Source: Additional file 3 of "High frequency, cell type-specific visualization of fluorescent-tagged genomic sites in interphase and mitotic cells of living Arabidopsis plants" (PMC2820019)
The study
The authors work on fluorescent tagging of genomic sites in living Arabidopsis thaliana. Arrays of lac operator repeats inserted in the genome are bound by a Lac repressor fused to a fluorescent protein. They test ways to improve expression of this fusion protein and image the tagged sites in different cell types.

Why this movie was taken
It is part of the work on mitotic cells in the root division zone. The plant is homozygous for tagged line 107, with a second transgene expressing EGFP-LacI (green, binds the operator arrays) and histone H2B-DsRed monomer (red, chromatin), both under the RPS5 promoter. The original insert also carries a DsRed-LacI gene. The recording is one 3D stack of 33 planes, 0.2 µm apart, taken over about 4 min and begun on a metaphase plate. The 33 frames appear to be these planes in order, so focal depth and time change together (roughly 7 s per frame). No scale bar or clock is seen.

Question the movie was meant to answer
Can tagged sites be seen and followed in a living mitotic cell, and how do they and the chromatin behave during the recording?

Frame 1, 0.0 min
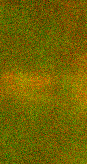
The subject is a dividing cell in the Arabidopsis root division zone, where RPS5 drives strong expression of both reporters. H2B-DsRed builds into nucleosomes and so marks all chromatin, while EGFP-LacI binds the lac operator arrays at the line 107 insertion site and should mark that locus as a compact spot. Because the plant is homozygous, both homologues carry the site. After replication each has two sister copies, held together by cohesin until anaphase, when separase cuts the cohesin and kinetochore microtubules draw the sisters apart. The test is whether LacI stays bound to condensed chromosomes, and whether the tagged sites can be followed as chromatin moves.

At this first plane the chromatin fits the recorded metaphase plate: H2B-DsRed forms one undivided band across the cell, strongest along one face, as a plate seen roughly edge-on would. The enrichment alongside is probably the nucleus of a neighbouring cell. EGFP-LacI is diffuse through the cell but more concentrated over the chromatin and just beside it. Unbound protein lingering near the chromosomes after the nuclear envelope broke down could produce this, as could weak binding to DNA in general or autofluorescence. A faint EGFP maximum on the plate's stronger face is too close to noise here to call a tagged site, which does not mean LacI is unbound.

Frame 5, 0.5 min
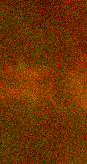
The cell is entering anaphase. Its single H2B-DsRed band has become two parallel ridges, first apparent a plane earlier, and the distance between them grows by about half in that last step. The two ridges move symmetrically away from the former plate's midline, as sister chromatids would after cohesin cleavage. A tilted or uneven plate could also look double as focus advances 0.8 µm, so the widening needs to continue before this is firm.

EGFP-LacI gives a faint, compact concentration on one face of the chromatin, and over the last three planes it lies progressively farther from the plate's midline. This is a candidate tagged locus, probably being carried poleward with its chromosome, which would mean that LacI stays bound to condensed DNA. It is faint but recurs beside the same part of the plate in each plane; no sister signal is clear on the opposite side. The EGFP background drops abruptly in this plane while its contrast hardly changes, which points to display scaling rather than bleaching or LacI release.

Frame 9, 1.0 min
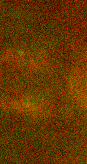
The cell is now clearly in anaphase. Its H2B-DsRed chromatin has split into two sets with a dim gap between them, and their separation grows about two and a half times in half a minute. Spindle microtubules are presumably pulling the freed sisters poleward, but with the poles unlabelled, kinetochore-fibre shortening and spindle elongation cannot be told apart. The neighbouring chromatin hardly shifts, which argues against tissue drift; a change of depth alone is also unlikely to produce this steady, opposed movement.

The candidate EGFP-LacI site holds up as a compact spot that moves outward with its chromatin set, ahead of its centre on the poleward side. A more diffuse partner emerges within the opposite set and also moves outward. They are plausibly sister copies of one locus, with LacI still bound during segregation; the other homologue may lie at another depth.

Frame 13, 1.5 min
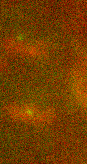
The cell continues anaphase, with both chromatin sets travelling outward and the distance between the tagged sites growing by a little under half in half a minute. The last step is smaller, but that alone doesn't show that anaphase is slowing. The neighbouring chromatin stays nearly still, so the spindle is doing the moving. One set travels about one and a half times as far as the other, and its tagged site about twice as far as the opposite one, perhaps because the spindle shifts within the cell or lies tilted through the planes. No H2B-DsRed bridge spans the gap, so at these depths the arms seem to have separated cleanly.

The second EGFP-LacI site is now a compact spot, probably because focus has reached it, which strengthens the case that LacI stays bound to condensed, moving chromosomes. The first still leads its chromatin poleward, while the second sits within its own set. True sisters should mirror each other, so differing depth or arm orientation may explain this, or the spots may come from different homologues.

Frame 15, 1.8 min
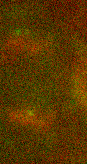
Anaphase continues, probably more slowly: the tagged sites move apart by less than a tenth in about 14 s, a lower rate than before, although changing depth makes the speed uncertain. The two H2B-DsRed sets still shift outward and remain compact, with no visible bridge, so the spindle is still carrying condensed chromosomes poleward.

Almost all the added distance comes from the leading EGFP-LacI site, which now lies just beyond the poleward edge of its chromatin. The other site barely moves while its chromatin advances past it, leaving it in the midzone-facing half of its set. Trailing is expected of a locus on an arm dragged behind its centromere; leading is not the general rule, though arms sometimes lead in plant endosperm (PMC5372008). The arms may be oriented differently in the two sets, or the planes may cut the sets unevenly. In the last plane a second, weaker EGFP-LacI spot appears beside the leading one, at the same distance from the midzone. It is probably the other homologue's array, as homozygosity predicts, now coming into focus.

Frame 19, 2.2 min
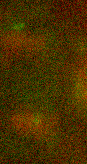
The spindle is still carrying the two chromosome sets poleward: the tagged sites move about a sixth farther apart in roughly half a minute, close to the rate just before. Both sites now contribute similarly, so the second one's earlier stall was temporary or a depth effect. It keeps pace with its H2B-DsRed set without catching up, staying slightly on the midzone side of its centre, as a locus on a trailing arm might. Its signal also broadens and weakens, probably because it is leaving focus.

The leading EGFP-LacI signal is now two separate spots side by side, resolved in each of the last three planes, and the newer one grows to match the first. Two homologues' arrays carried to the same pole would look like this; with the opposite site, three of the four expected arrays may now be visible. Both leading spots lie beyond the brightest chromatin, so their DNA may be too thin or out of focus to show. Channel misalignment is less likely, because the neighbouring nucleus shows no EGFP displacement in that direction. Both H2B-DsRed sets look softer, more likely from focus than from telophase decondensation.

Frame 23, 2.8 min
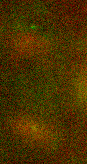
Poleward separation now appears to be slowing: the tagged sites gain only about a fifteenth in distance over half a minute, against about a sixth before. The second EGFP-LacI site supplies the gain, moving outward early and then nearly stopping within its obliquely lying H2B-DsRed set. The leading pair makes no further poleward progress. This would fit late anaphase, with the chromosomes nearing the spindle poles, but changing depth could also hide movement.

The two leading EGFP-LacI spots remain resolved for most of the interval. The one followed since early anaphase then fades while the later arrival persists as a tight spot, supporting the idea that both homologues' arrays lie close together, at slightly different depths. The surviving spot shifts sideways along its chromatin set, and the set's brightest part shifts the same way. Because the neighbouring nucleus stays put, whole-tissue drift is unlikely; the set may be swinging, or the planes may be cutting through a tilted one. Neither set clearly decondenses.

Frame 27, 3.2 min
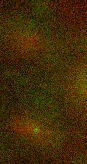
The chromosomes have probably reached late anaphase. Their two H2B-DsRed sets barely separate further, and the distance between tagged sites grows by only about a twentieth at most, so the slowing of poleward movement holds. That small gain is uncertain because the leading EGFP-LacI site fades almost to noise.

LacI in the opposite set becomes a sharper, brighter spot on the chromatin. This opposite change argues against general bleaching or LacI release; more likely one array is leaving focus as the other enters it, so the two sets lie at different depths. The opposite set's signal has now spanned roughly 3 µm of focus since 1.5 min, which is long for one small array. It was sharp then, broad and weak in the middle planes, and is sharp again now. Two arrays at different depths, one from each homologue, would explain this best, so the spot seen now may not be the one followed in early anaphase; a chromosome moving in depth could do the same. Dimming H2B-DsRed again probably reflects focus, and no re-formed nucleus is evident.

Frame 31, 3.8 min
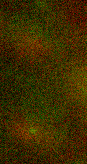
Poleward movement has essentially stopped within what these planes can resolve, fitting the end of anaphase: the second tagged site makes no outward progress, and its H2B-DsRed set and the opposite one stay about equally far apart. The EGFP-LacI spot instead shifts sideways along its chromatin, mostly early in the interval, while the opposite set's brightest region shifts the other way and the neighbouring nucleus holds position. The segregated sets may be turning slightly about the spindle midzone, though successive planes through tilted sets would look similar.

The spot remains compact, then broadens and weakens somewhat, more likely from noise or a small change of focus than from array decondensation or LacI release. The leading site can no longer be followed. No rounded daughter nucleus or division plate is evident. LacI thus appears to remain bound through segregation, but this single changing-depth stack cannot securely establish which spots are sisters, nor give true three-dimensional speeds.

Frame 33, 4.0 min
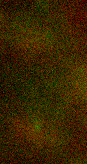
The chromosomes make no further poleward progress, so the end of anaphase still fits. The EGFP-LacI spot slips back toward the midzone and sideways over both planes, ending in the midzone-facing half of its H2B-DsRed set but still within it. Its chromatin shows no matching retreat. The locus could lie on an arm trailing toward the midzone, or later planes could be cutting an obliquely tilted chromosome at a different point; a real backward pull is less likely. The opposite set's H2B-DsRed looks fainter, while the diffuse EGFP over it is about twice as strong, relative to the midzone, as in mid-anaphase. Unbound LacI gathering around chromatin before a nucleus re-forms could do this, but so could a change of depth.

The spot is compact in the first of these planes, then weaker and drawn out toward the midzone in the last. LacI signal on this set has now spanned about 4 µm of depth since 1.5 min, so either the locus moved with the focus or, more likely, more than one array was followed. The recording ends with tagged DNA still detectable after segregation, but no visible daughter nuclei.

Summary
In this dividing root cell, the spindle separates sister chromatids while H2B-DsRed marks all chromatin and EGFP-LacI marks the line 107 operator arrays. At 0.0 min the chromatin is a single band, consistent with the recorded metaphase plate. By 0.5 min it is two ridges, and by 1.0 min two sets lie clearly apart, two and a half times farther than at 0.5 min, as expected once separase has cut cohesin and microtubules pull sisters poleward. The neighbouring nucleus stays nearly still, so tissue drift cannot explain the separation.

A LacI spot accompanies each set, and from 1.8 min a second spot appears beside the leading one. The sites move apart quickly until about 1.5 min and more slowly to 2.2 min, then gain little by 3.2 min. Poleward progress has essentially stopped by 3.8 min, fitting late anaphase. The leading spots fade by 3.2 min, while the opposite set still carries one at 4.0 min. No bridge, daughter nucleus or division plate is evident. Because depth changes with time, the slowing and the fading could partly be focal.

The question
Partly. EGFP-LacI spots are visible in a living anaphase cell and move outward with the chromatin, so LacI probably stays bound to condensed chromosomes. At 1.0 min each set has one spot; at 2.2 min the leading side has two and the opposite set one; 3.2 and 4.0 min show one clear spot still within its set. Chromatin separation is the firmest result, from 0.0 through 2.2 min.

Secure tracking is not shown. A site is only a faint candidate on the starting plate, and at most three of the four expected arrays are seen together. The authors' companion rendering (Additional file 4) follows one site per pole, but the leading signal passes from one spot to its neighbour, and the opposite one sharpens twice, near 1.5 and 3.4 min, as two arrays at different depths would. A single stack cannot establish sister identity, true speeds or loss of binding.

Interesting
1. The leading LacI spots lie poleward of their visible chromatin, clearest at 2.2 min, while the opposite site does not mirror this. The locus may sit on an unusually oriented arm; arms sometimes lead in plant endosperm (PMC5372008). LacI aggregation is an alternative, and channel offset is less likely because the neighbouring nucleus shows none in that direction. Confidence is low to moderate. Marking centromeres with CENH3, aligning channels with beads and imaging plants without operators would test this.

2. The leading signal is two spots side by side from about 1.8 to 2.6 min. Homologous arrays may lie together, by chance or through LacI tethering; euchromatic associations are relatively seldom in Arabidopsis nuclei (PMC4230181). Confidence is moderate that there are two spots, low for the cause. Fast full stacks of homozygous and hemizygous plants, with a LacI mutant unable to tetramerise, would help.

3. The neighbouring nucleus keeps strong diffuse EGFP, whereas the separating sets carry less. Over the leading set it roughly doubles relative to the midzone between 2.0 and 4.0 min. Unbound LacI may be released at envelope breakdown and gather again as nuclei re-form. Confidence is low, given changing depth and possible autofluorescence. An envelope marker followed from prophase to G1, with non-EGFP controls, would test it.

